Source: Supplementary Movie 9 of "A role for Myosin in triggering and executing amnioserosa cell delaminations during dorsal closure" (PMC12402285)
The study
The authors film the amnioserosa, an extra-embryonic epithelium of living Drosophila embryos, during dorsal closure. They change non-muscle Myosin activity in the whole tissue or in groups of cells and study how single cells leave the epithelium (delaminate).

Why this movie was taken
It belongs to the whole-tissue Myosin perturbations. The amnioserosa expresses ctMLCK, a constitutively active Myosin light chain kinase used to raise Myosin activity. Red is ECad:mTomato (E-cadherin, cell junctions); green is aniRBD:GFP, a sensor of Rho activity. Single panel; each frame is a maximum projection of the 3 most apical sections, 1 µm apart, every 30 s; the printed clock runs from 0 to 17 min. Scale bar 10 µm.

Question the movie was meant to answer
Where in the cells is the Rho sensor found when Myosin activity is raised, and does this change over time or differ between cells?

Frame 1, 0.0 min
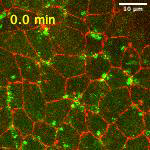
The amnioserosa is a single-layered epithelium covering the dorsal gap of the embryo. During dorsal closure its cells contract their apices, helping draw the flanking epidermis together, and a few leave the layer by delaminating. Actomyosin powers this from a pulsing medial-apical network and from junctions, where E-cadherin transmits force between neighbours. Active, GTP-bound Rho normally promotes contraction through Rho kinase, which raises Myosin light chain phosphorylation, and through formin-driven actin assembly. If the genotype is as inferred, ctMLCK phosphorylates the light chain directly, downstream of Rho, so the sensor asks whether extra contractility feeds back on where Rho is active.

At the start the epithelium is continuous: E-cadherin outlines closely fitting polygonal cells, mostly about 8–12 µm across, with many fairly straight borders that are compatible with tension but do not measure it. Rho activity appears patchy, since aniRBD:GFP gathers in micron-sized clusters at or beside junctions, often near vertices, over a weak cytoplasmic background. Cells differ: one small cell has a large cluster against one border, a rounded neighbour has a faint medial band, and several larger cells have almost no medial enrichment. The clusters could be transient Rho pulses or stable junctional foci; one frame cannot tell, nor identify a delaminating cell.

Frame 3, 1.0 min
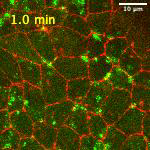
Rho activity now separates into foci that last and foci that turn over within 30–60 s, so the choice posed earlier between transient pulses and stable junctional sites looks like a mixture. The small cell keeps its large aniRBD:GFP cluster against the same border throughout. Below it, the focus at its neighbour's corner also persists, but spreads along the E-cadherin junction. Elsewhere, a large cell's cluster first extends inward from its vertex, then largely disappears by 1.0 min. Another cell builds a medial focus from diffuse signal, while the rounded cell's medial band fades.

The brief foci fit local Rho activation followed by inactivation, probably through GAPs recruited with the contractile network, although actomyosin flow or movement out of the thin apical projection could contribute. The lasting ones may mark sustained contractility at junctions. The rounded cell becomes more angular as its neighbours shift, but no cell visibly leaves the layer.

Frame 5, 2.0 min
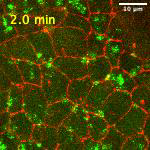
Two neighbouring cells now start medial-apical Rho pulses, so Rho activity in a single cell can shift between junction and apex within about a minute. In the cell with aniRBD:GFP along its upper junction and corner at 1.0 min, the sensor spreads over the medial apex by 1.5 min and condenses into a bright off-centre cluster by 2.0 min, while the junctional signal falls. The cell above, almost empty medially before, follows the same diffuse-to-compact course more weakly and seems to narrow slightly.

This sequence fits local Rho activation followed by contraction of the medial actomyosin network, which would gather active Rho inward, although new activation could also produce the cluster. The focus on the E-cadherin junction beside the brighter pulse persists and tightens, supporting separate junctional and medial pools. Several large cells still lack medial enrichment, so raised Myosin activity, if the inferred genotype is right, has not synchronised Rho across the tissue. No cell leaves the layer.

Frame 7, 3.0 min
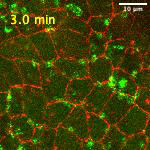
Rho activity now follows different courses in the two cells that began pulsing together. In the stronger one, the medial aniRBD:GFP cluster rounds up and stays bright while the neighbouring junctional focus enlarges, and the sensor appears along the lower E-cadherin border, first as patches at 2.5 min and then toward the far vertex. This revises the earlier idea of a switch from junction to apex: both pools can be active together. In the cell above, the cluster flattens into a thin band without visibly spreading to its borders, probably a pulse ending.

A strong Rho pulse does not guarantee apical shrinkage. The brighter cell's lower border moves outward, and the neighbour below looks smaller. That neighbour may be pulling harder, or the bright cell's contraction may be off-centre and resisted.

Elsewhere, a cell near the left edge condenses a medial focus at 2.5 min and loses it by 3.0 min, while another gathers diffuse signal into a compact patch at its side border. Timing remains cell-specific, and no cell leaves the layer.

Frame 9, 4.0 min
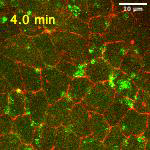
A third cell mounts a strong Rho pulse and loses apical area as it does so. It sits beside the six-sided cell whose far border carries the long-lived focus (called the rounded cell from here on, and not the one that had the early medial band). The pulse begins off-centre, against the shared borders: weak, scattered aniRBD:GFP at 3.0 min becomes a patch along the lower and side junctions by 3.5 min, then condenses in that corner. The E-cadherin borders above and below draw closer, and the whole apex falls from about 75 µm² at 3.0 min to 55–60 µm² by 4.0 min, although its upper border is faint. An off-centre pulse can therefore go with contraction of the entire apex. A pull from the rounded cell could contribute.

The earlier strong pulse is loosening. Its compact medial cluster becomes broader and grainier, as expected if Rho is being inactivated or the network relaxes, while sensor on the lower border retreats toward one vertex. The adjacent junctional focus persists. The cell above has lost its band, supporting a pulse ending.

The small upper cell's border cluster, bright until 2.0 min, has faded steadily and is gone by 4.0 min, so long-lasting foci can also turn over, although it could have left the thin apical projection. The third cell still has a clear apex and has not left the layer.

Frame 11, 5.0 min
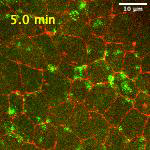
Rho activity in the third cell's corner is now breaking up, with the loss starting in its centre. The aniRBD:GFP patch stays compact at 4.5 min, then by 5.0 min opens into strips near the upper and lower E-cadherin borders. Either medial Rho is inactivated first or the network is pulled apart toward its junctional anchors; the sensor alone cannot separate these.

The older strong pulse keeps weakening and stretches out off-centre, while a new patch forms beneath that cell's upper border. Sensor also builds along the rounded cell's lower junction and at the vertex beyond it, while the long-lived junctional focus persists. Active Rho therefore returns to borders as medial pulses decline, although the two need not be causally linked.

Pulses begin elsewhere too: a large, previously quiet cell gathers a focus. The narrow cell near the left edge concentrates scattered sensor into its lower corner while narrowing slightly, compatible with contraction. No cell visibly leaves the layer.

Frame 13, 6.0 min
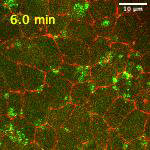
Rho activity in the older strong cell has passed from the medial apex to its upper border. The medial aniRBD:GFP cluster thins into strands by 5.5 min and is mostly gone by 6.0 min, while the patch beneath the upper E-cadherin junction becomes compact and bright. Inward flow cannot explain this; network retraction toward junctional anchors or fresh activation there could. The long-lived focus on the adjacent border survives but shrinks.

The rounded cell's border activity also relocates. Its lower junction loses the sensor, while a patch broadens around its upper vertex, where E-cadherin becomes less sharply defined, perhaps because the junction is being buckled or tilted by uneven pull.

The third cell's corner keeps loosening, and its apex stops shrinking, staying near 55–60 µm² since 4.0 min. The area lost during its pulse is not regained, as expected if junctions or the remaining network hold the smaller shape.

Elsewhere, two nearby patches at the top edge coalesce into a broad one, and the large cell's new focus stays compact and brightens through 6.0 min. Timing remains uncoordinated, and no cell has lost its apex.

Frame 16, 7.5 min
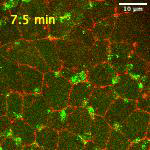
The third cell fires again in the same corner and shrinks again, so its apex contracts in steps that accompany Rho pulses. Residual aniRBD:GFP gathers against its side border by 6.5 min, extends along the lower E-cadherin border, then condenses into two adjoining clusters by 7.5 min, about 3.5 min after the first pulse. Over the same time the apex falls from 55–60 to about 40 µm², half of its starting size. Medial Myosin pulses in this tissue are reported to recur every 1.5–6 min [PMC4656187], so the interval is ordinary; the lasting loss of area, mostly in one cell, is what stands out and could be the start of a delamination. Local retention of Rho activators or leftover contractile network could favour that corner.

The older strong cell instead appears to relax: its middle clears of sensor and its apex opens slightly and rounds, while activity remains in foci around its borders. Weaker medial contraction would permit this, but neighbours may also be pulling it open. The long-lived border focus, shrinking at 6.0 min, has recovered.

The rounded cell's vertex patch disperses and its upper junction sharpens again, supporting a temporary distortion. Two cells below build new compact clusters next to junctions. One oblique E-cadherin border higher up fades by 7.0 min, possibly by leaving the projected planes.

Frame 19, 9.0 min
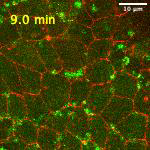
The third cell keeps losing apical area while active Rho comes to fill much of what remains. The two aniRBD:GFP clusters merge by 8.0 min, then spread into an arc and, by 9.0 min, a continuous bar about 6 µm long between the upper and lower E-cadherin borders. The apex has by then narrowed to roughly 20–30 µm², from about 40 at 7.5 min, and the bar spans most of its length. Its shape therefore probably follows the flattened apex, although a network drawn out between end anchors would look similar. Unlike the first pulse, this one is not followed by a pause in shrinkage, as expected if the cell is delaminating. The rounded cell beside it widens slightly.

Toward the upper right, a cell with only weak specks builds a bright medial cluster within 30 s and holds it for at least a minute. Such speed suggests local activation more than slow gathering. Its neighbour's cluster becomes ring-like, compatible with inactivation starting in the middle.

Below the third cell, one compact cluster hollows and disperses by 9.0 min as sensor appears at the nearby junction; another splits into two foci and dims. The older strong cell stays open and medially clear, supporting relaxation, with its border foci fragmenting. The long-lived focus persists but is smaller by 9.0 min.

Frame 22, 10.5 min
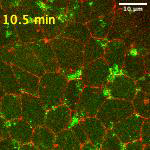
The third cell's apex is nearly closed. It falls to about 17 µm² by 10.5 min, a fifth of its starting area, and aniRBD:GFP fills much of the remaining sliver as a short bar tilted toward the side border. The rounded cell widens, as if neighbours are taking up the space, while the cell below the bar becomes narrower. Sustained Rho activity in a shrinking apex fits delamination driven at least partly by the cell's own contraction; pushing or pulling by neighbours could add to it.

In the cell directly above the open, medially clear cell, active Rho shifts from medial apex to junction. A ring of sensor lies inside its right border by 9.5 min, elongates toward the lower border by 10.0 min and then spreads over the E-cadherin junction with the open cell, where the long-lived border focus smears out and loses its identity. The earlier ring lay on the other side of that right border at 8.5 min, so two neighbouring cells probably made rings in succession. Off-centre network flow or retraction toward an anchor fits the later path, although fresh activation ahead of it could contribute.

The cell to the right builds a broad, partly hollow cluster by 9.5 min that compacts into a bright patch, so a ring can precede condensation and is no reliable sign of inactivation. In the lower centre, scattered foci give way to one cluster beside a border, by gathering or selective persistence.

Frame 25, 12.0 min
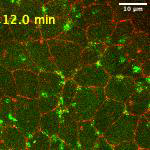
The third cell leaves the apical surface. By 11.5 min its apex is only about 14 µm², with dimming aniRBD:GFP pressed against its borders, and at 12.0 min it is gone. In its place the narrow cell below and the large cell above meet along a short E-cadherin border about 4 µm long, with the rounded cell closing in at one end. The neighbours have therefore sealed the gap with a new contact, as expected after delamination. The vertex at the other end carries a bright elongated Rho focus, which could belong to the neighbours or be a remnant of the lost apex.

The final closure was not filmed. Both E-cadherin outlines and Rho foci change abruptly across the field in this one interval, far more than in any other 30 s step, so several minutes may be missing or the embryo may have moved. The central cells can still be matched by their shapes and borders: the rounded cell, the open cell and the narrow cell all remain, and only the third cell is missing. Clusters that vanished elsewhere cannot be called ended pulses.

Just before the jump, the lower-central cluster breaks into specks and the bright patch in the right-hand cell weakens. Beside the open cell, the spread signal separates into one cluster on the E-cadherin junction and another just off it, supporting junctional and medial pools with partly independent lifetimes.

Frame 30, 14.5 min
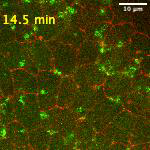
The gap left by the third cell stays sealed: the new E-cadherin contact between the narrow cell and the large cell above it persists through 14.5 min, so the lost apex does not reappear. The Rho focus at the vertex beside this contact also lasts throughout, whereas a bright cluster next to it appears at 12.5 min and is gone within a minute. Continued contractility at the closure site could hold the new contact together, but the sensor alone cannot show that.

Along the narrow cell's upright border, the chain of aniRBD:GFP foci fades from 13.0 min and is largely gone by 14.0 min, although E-cadherin remains visible. Losing the sensor while the junction persists points to local Rho inactivation.

On the right, one large cluster holds for over a minute, stretches along its border by 14.0 min, then loosens. To its left, grainy medial signal appears at 14.0 min and gathers into an arc near the lower border by 14.5 min, fitting fresh activation followed by off-centre contraction. Neighbours therefore keep separate timing.

E-cadherin outlines fade broadly, especially in the lower right, probably because cells leave the projected planes; junction loss there cannot be inferred.

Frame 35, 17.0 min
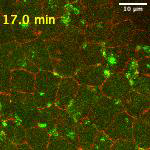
Active Rho now completes a clear diffuse-to-compact pulse in a cell on the right. Its apex is almost empty medially at 15.0 min, fills with grainy aniRBD:GFP by 15.5 min, condenses by 16.0 min and stays bright to the end, as expected if local activation precedes network contraction. The arc below compacts and persists too, supporting off-centre contraction. The large cluster to its right instead brightens, hollows out and by 17.0 min stretches and dims, probably as contraction ends. The patch near the top also compacts, then opens into an arc.

At the site of the lost third cell, the new E-cadherin contact and the vertex focus beside it both survive to 17.0 min, so the closure is stable and junctional Rho outlasts medial clusters. The narrow cell below widens, from about 54 µm² at 12.0 min to about 65, as expected if it shares the freed space, although relaxation after its earlier narrowing would do the same. E-cadherin outlines sharpen again at centre and left, so their earlier fading there was probably focal.

Overall, active Rho occupies both junctions and medial apices, with timing specific to each cell. One cell that pulsed repeatedly lost its whole apex, while others pulsed as strongly without leaving. This film alone cannot attribute these patterns to raised Myosin activity.

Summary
Amnioserosa cells contract their apices during dorsal closure, and a few leave the layer. Active Rho normally drives contraction by promoting Myosin activation and actin assembly, and E-cadherin junctions carry the force between neighbours. Here aniRBD:GFP showed Rho activity as uneven foci at borders and vertices at 0 min, then as asynchronous pulses. By 2–3 min, one strong cell condensed diffuse sensor into a medial cluster beside a persistent junctional focus; its apex did not shrink, and it stayed in the layer. A third cell behaved differently. It pulsed in one corner at 3.5–4.5 min and again from 6.5 min, and its apex fell from about 85 µm² to 55–60 at 4 min, paused until 6 min, then fell to 40 at 7.5, 17 at 10.5 and 14 at 11.5 min. The sensor filled much of the closing apex. At 12 min the cell was gone and its neighbours met along a new E-cadherin contact that lasted to 17 min, so it most likely delaminated. An abrupt field-wide change at 12 min, probably missing time or movement, hid the last step. Pulses in other cells continued to the end.

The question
The movie answers this in part. If the genotype is as inferred, the Rho sensor under raised Myosin activity occupies two sites: E-cadherin borders and vertices, and medial-apical clusters that are often off-centre (3.0 min shows both). It changes within 30–60 s and can pass from medial to border, as in one cell between 3.0 and 6.0 min. Cells differ in timing, strength and site, and in outcome: the cell that lost its apex held active Rho there from 6.5 min until it closed. In the paper's film of the sensor without a Myosin perturbation, which appears to be Movie 5, most cells have diffuse sensor and few foci, but one closing cell gathers bright foci that remain after closure. Many foci also appear in the film that appears to be Movie 8, where Myosin activity is lowered. With one embryo of each and different image contrast, abundant foci cannot be attributed to ctMLCK.

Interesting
First, the delaminating cell shrank in steps. Area fell during each of two Rho pulses in the same corner, was held between them, and then kept falling while Rho stayed high. Pulses may become productive once something, such as junction removal or a lasting network, stops the apex reopening. I am confident of the shrinkage and less sure that Rho drives it, as this is one cell. Measuring Rho and area in many delaminating cells, or switching Rho off in one by light, would test it.

Second, medial activity sometimes ended with sensor at a border (3.0–6.0 and 9.5–10.5 min). The network may retract toward a junctional anchor, or Rho may be activated there afresh. I am moderately sure of the sequence and unsure of the mechanism. Fast imaging with labelled Myosin, or laser cuts between cluster and border, could separate them.

Third, a strong pulse did not guarantee apical shrinkage: the brightest early cell grew from about 53 to 67 µm² between 1.0 and 4.0 min as the cell below it shrank. Neighbours may resist it, or Rho and force may be uncoupled if ctMLCK already keeps Myosin active. I have low confidence in the cause. Correlating Rho, Myosin and apical area against controls would test it.

